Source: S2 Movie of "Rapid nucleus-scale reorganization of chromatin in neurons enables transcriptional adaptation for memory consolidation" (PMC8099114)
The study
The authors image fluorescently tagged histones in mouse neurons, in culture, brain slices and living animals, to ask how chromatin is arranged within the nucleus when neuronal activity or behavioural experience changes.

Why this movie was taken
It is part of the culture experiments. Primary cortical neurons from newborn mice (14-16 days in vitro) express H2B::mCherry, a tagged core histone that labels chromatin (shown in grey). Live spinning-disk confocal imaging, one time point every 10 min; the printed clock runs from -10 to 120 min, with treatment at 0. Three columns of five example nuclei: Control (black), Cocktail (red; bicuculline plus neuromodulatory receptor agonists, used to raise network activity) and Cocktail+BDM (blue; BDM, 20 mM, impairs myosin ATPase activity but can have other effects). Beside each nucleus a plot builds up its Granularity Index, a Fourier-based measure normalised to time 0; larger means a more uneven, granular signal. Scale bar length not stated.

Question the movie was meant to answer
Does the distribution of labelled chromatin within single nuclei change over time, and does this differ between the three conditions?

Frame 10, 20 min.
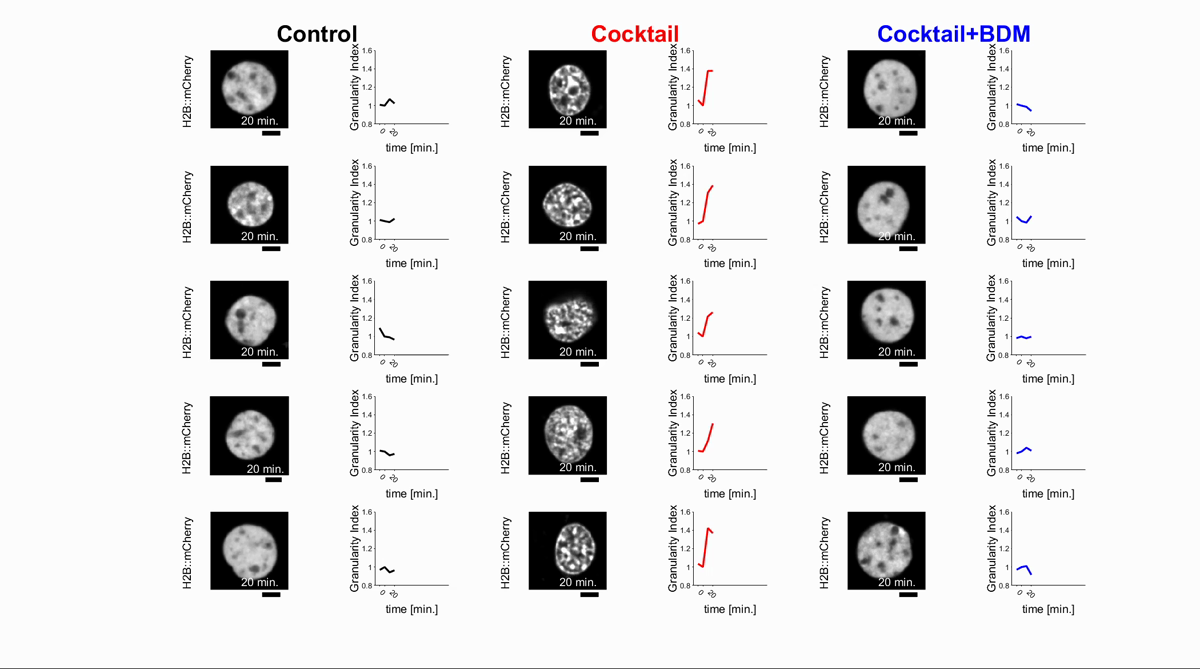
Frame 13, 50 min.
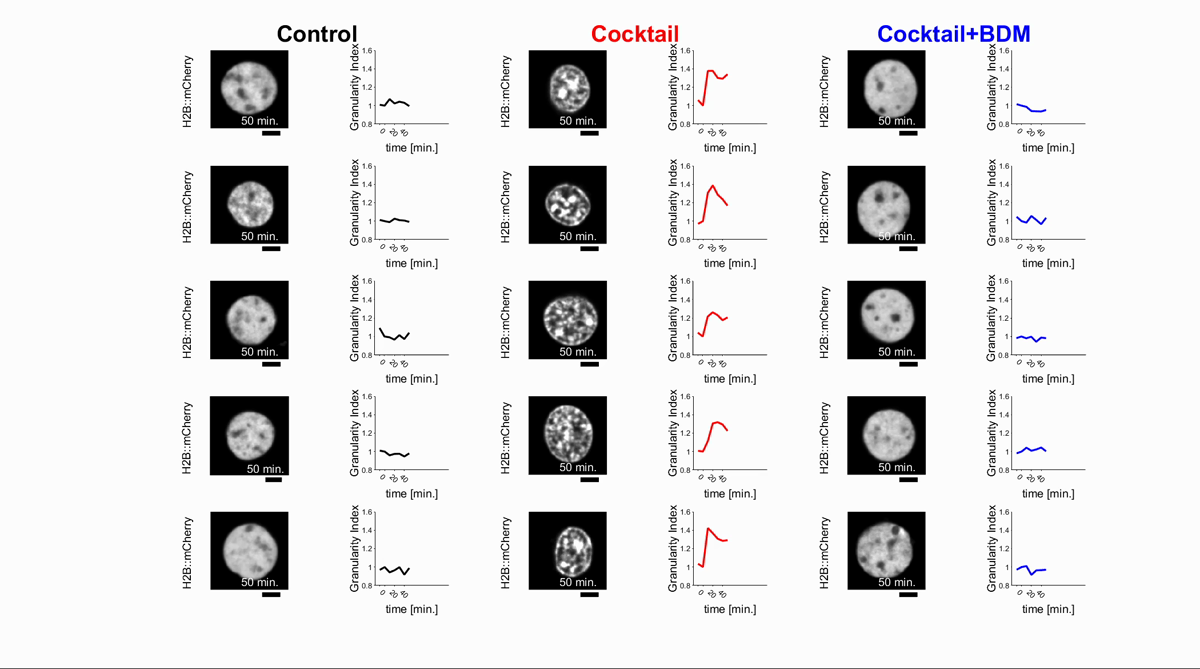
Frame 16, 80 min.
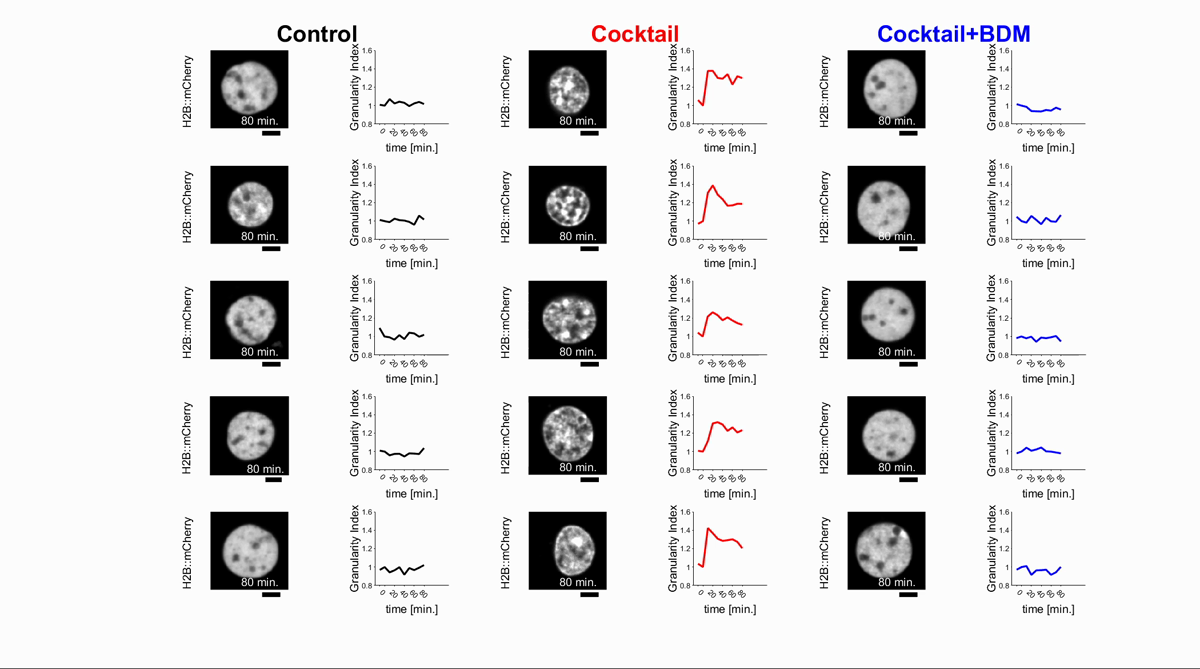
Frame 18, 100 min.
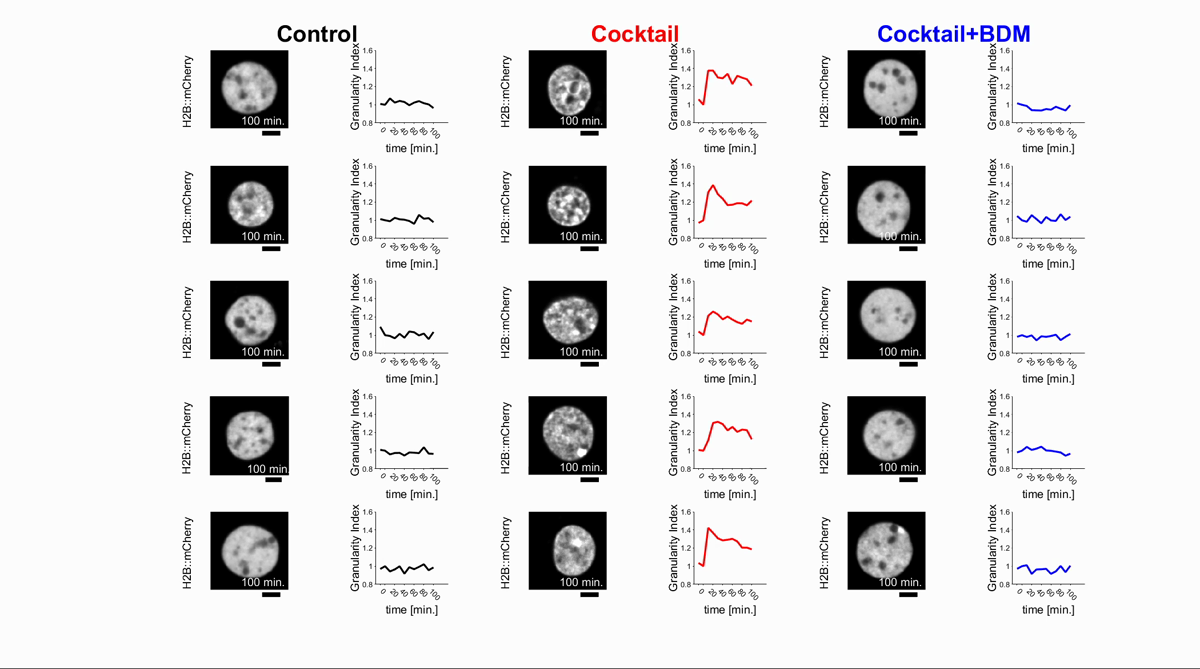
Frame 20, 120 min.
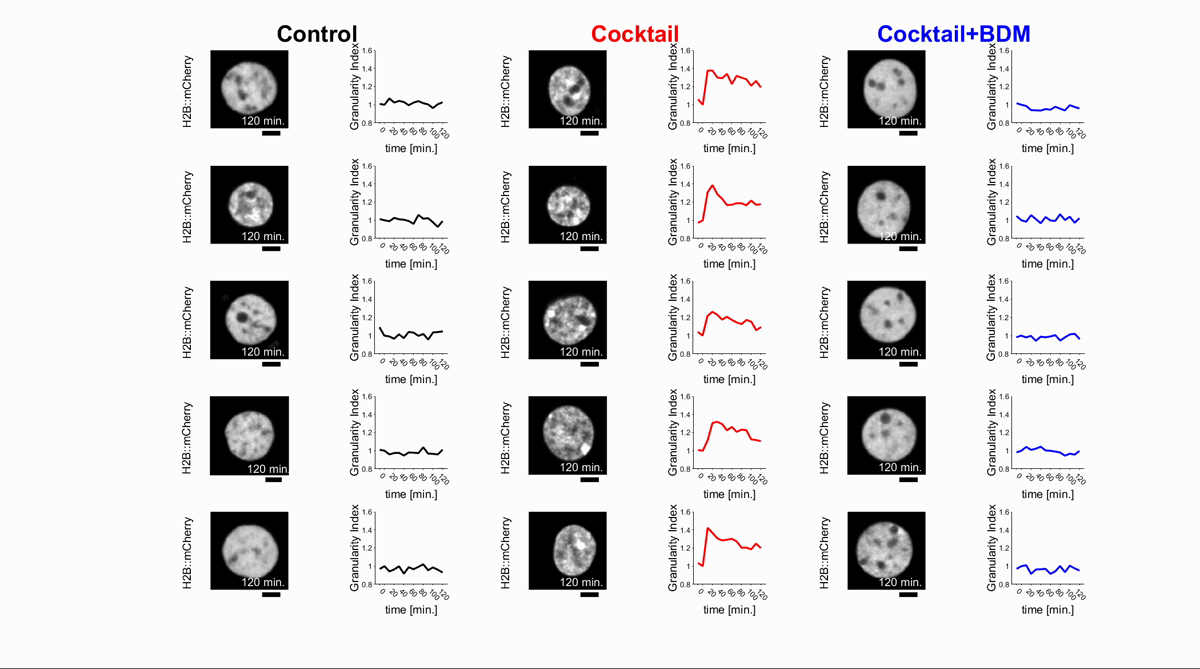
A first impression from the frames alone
Within one nucleus, visible release may be a late, fairly quick step instead of a slow decay. Seen: the fifth nucleus still has discrete bright clumps and dark channels at 60 min, is partly filled at 70, and is nearly even by 80. The second nucleus remains clumped much longer. Inference: much of the slow release seen across the group may come from different plateau lengths, with dissolution in some nuclei taking about 20 min, close to the speed of compaction. That would suggest a threshold or loss of a sustaining signal in each cell, and it qualifies my earlier reading of uniformly slow release. A focus shift could exaggerate the step, and other nuclei fade more gradually.

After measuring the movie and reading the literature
Clumped chromatin holds, then loosens, in some neurons
In two of nine stimulated mouse neurons, and perhaps a third, the clumped DNA packaging stayed strong and then loosened over about half an hour; three faded without a clear delay and three were still mostly clumped at two hours.

Raising network activity makes neuronal chromatin clump within 10-30 min. Is the clumping held and then let go, or does it melt steadily? The mechanism proposed by the first reader, a threshold or loss of a sustaining signal, cannot be tested: no activity was recorded in these nuclei and frames are 10 min apart. The proposal that slow group release is staggered fast steps came out against: single releasing nuclei take 27-53 min to fall from 80 to 20%, and their mean curve takes 38.

What was seen at 60-80 min is correct. The fifth cocktail nucleus holds 69% of its added contrast at 60 min and 12% at 80, about 20 times the noise of unstimulated nuclei. Loss nevertheless spans about 40-90 min. Blur does not explain it, since the nuclear edge stays sharp when equivalent blurring would double its width. A change of plane or pose may exaggerate it, because the pattern correlates poorly around the step and the brightest section is chosen at every time.

I tested delayed against gradual loss in the six nuclei that release, with four contrast measures and three starting times. Two of nine cocktail nuclei, the fifth here and the independent S1 nucleus, favour delay on three measures. Gradual simulations seldom produce such gains. S1 is the better case: constant area, stable pattern and little saturation. The fourth measure, depth of the dark channels, is neutral or against in both, and it is the one least affected by clipped bright pixels; this is unresolved. The second nucleus is equivocal. Nuclei 1, 3 and 4 show no clear delay. Three S3 nuclei still keep 67-98% of their added contrast at the end, although photolabelling and a second construct may contribute.

So release differs between cells in timing and probably in shape; a general hold-then-drop rule is not supported.

The paper reports that clumping is transient and plots these nuclei in Fig 1C without analysing release. Its Granularity Index does not favour delay in any S2 nucleus. That counts against me, unless the index, which falls in nucleus 2 while contrast is maximal, reflects granule size; that is inference. Slice figures sample hourly and show photolabel spread.

The nearest work I opened shows clustering in neurons reversing after washout, by fixed electron microscopy; other cells release within 10 min to an hour. What remains new is small: unequal holding times in nine live neurons with the drug still on. Fixed-plane stacks every 1-2 min with calcium would decide it.

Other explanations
(1) Plane or pose change (Methods take the brightest section). For: low pattern correlation and +5% area by 80 min in nucleus 5; nucleus 1 contrast follows area from 70 to 90 min (0.28 at 1881 px, 0.22 at 1641, 0.26 at 1885). Against: edge stays sharp; S1 is stable. Sole cause of all delays 0.1; exaggerates the nucleus 5 step 0.5.
(2) Clipping or display scaling creating plateaus. For: 6-7% saturated pixels in nucleus 5 and 6-8% in nucleus 2 during the hold; the clipping-resistant dark-channel measure gives no clear delay in either nucleus 5 (-0.5 to +0.8) or S1 (-15.7 to +1.5). Against: S1 has at most 2% saturation and CV and Laplacian agree with band-pass contrast. 0.2. This is the main unresolved objection.
(3) Smooth gradual loss in every cell. For: 3 of 6 releasing nuclei, nucleus 2 on some measures, and dark-channel depth. Against: simulations rarely reach the gains seen in nucleus 5 and S1. 0.25.
(4) Bleaching: ratio metric and flat controls make it unlikely. 0.03.
(5) Cause of release (fading bursts, drug decay, desensitisation, calcium or ATP recovery, chromatin programme): not separable.
(6) S3 holds longer because of photolabelling or double expression rather than cell-to-cell variation: possible, 0.3.

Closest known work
Nearest: PMC6062868 (passages opened), fixed EM of hippocampal neurons: chromatin clusters by 30 s of depolarisation and needs at least 10 min in control medium to revert after 3 min high K+. Same: reversible stimulation-induced clustering. Differs: washout, fixed samples, no single-nucleus trajectories.
PMC3694102 (passages opened): ATP depletion compacts HeLa chromatin in 10 min, reversed within 10 min of washout, live H2B. Differs: not neurons, stressor removed.
PMC4635527 (passages opened): ischaemia-like compaction in HL-1 cells relaxes in tens of minutes; most cells restored at 60 min.
PMC8099114 (source, passages and figures opened): reports transience.
Left as new: only the cell-to-cell difference in how long clumping is held, in live neurons with the drug still present.

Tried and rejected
- Earlier count of three clear delays cut to two: across four measures and three fit starts nucleus 2 is equivocal; its Laplacian favours a line from 40 min (-13.6) and in a check a line beat the sigmoid.
- Earlier comparison with the exponential alone overstated the gains (12-25 AICc); the fair comparison includes a line.
- Earlier '+9% area' covered 60-100 min; over 60-80 min it is +5%.
- Earlier claim that averaging broadens release: widths 27-53 v mean 38 min, so little support.
- Dark-channel depth does not show a clear delay in nucleus 5 or S1.
- GI as test of the step: favours gradual fits and tracks contrast poorly in nucleus 2.
- First edge-width routine failed; redone with a blur positive control.
- Sigmoid fits to S3 are meaningless: release incomplete. In S3_3 contrast anticorrelates with area (r=-0.79), so shape change contributes.
- Seven searches found no paper on single-neuron release kinetics; open titles and abstracts only.

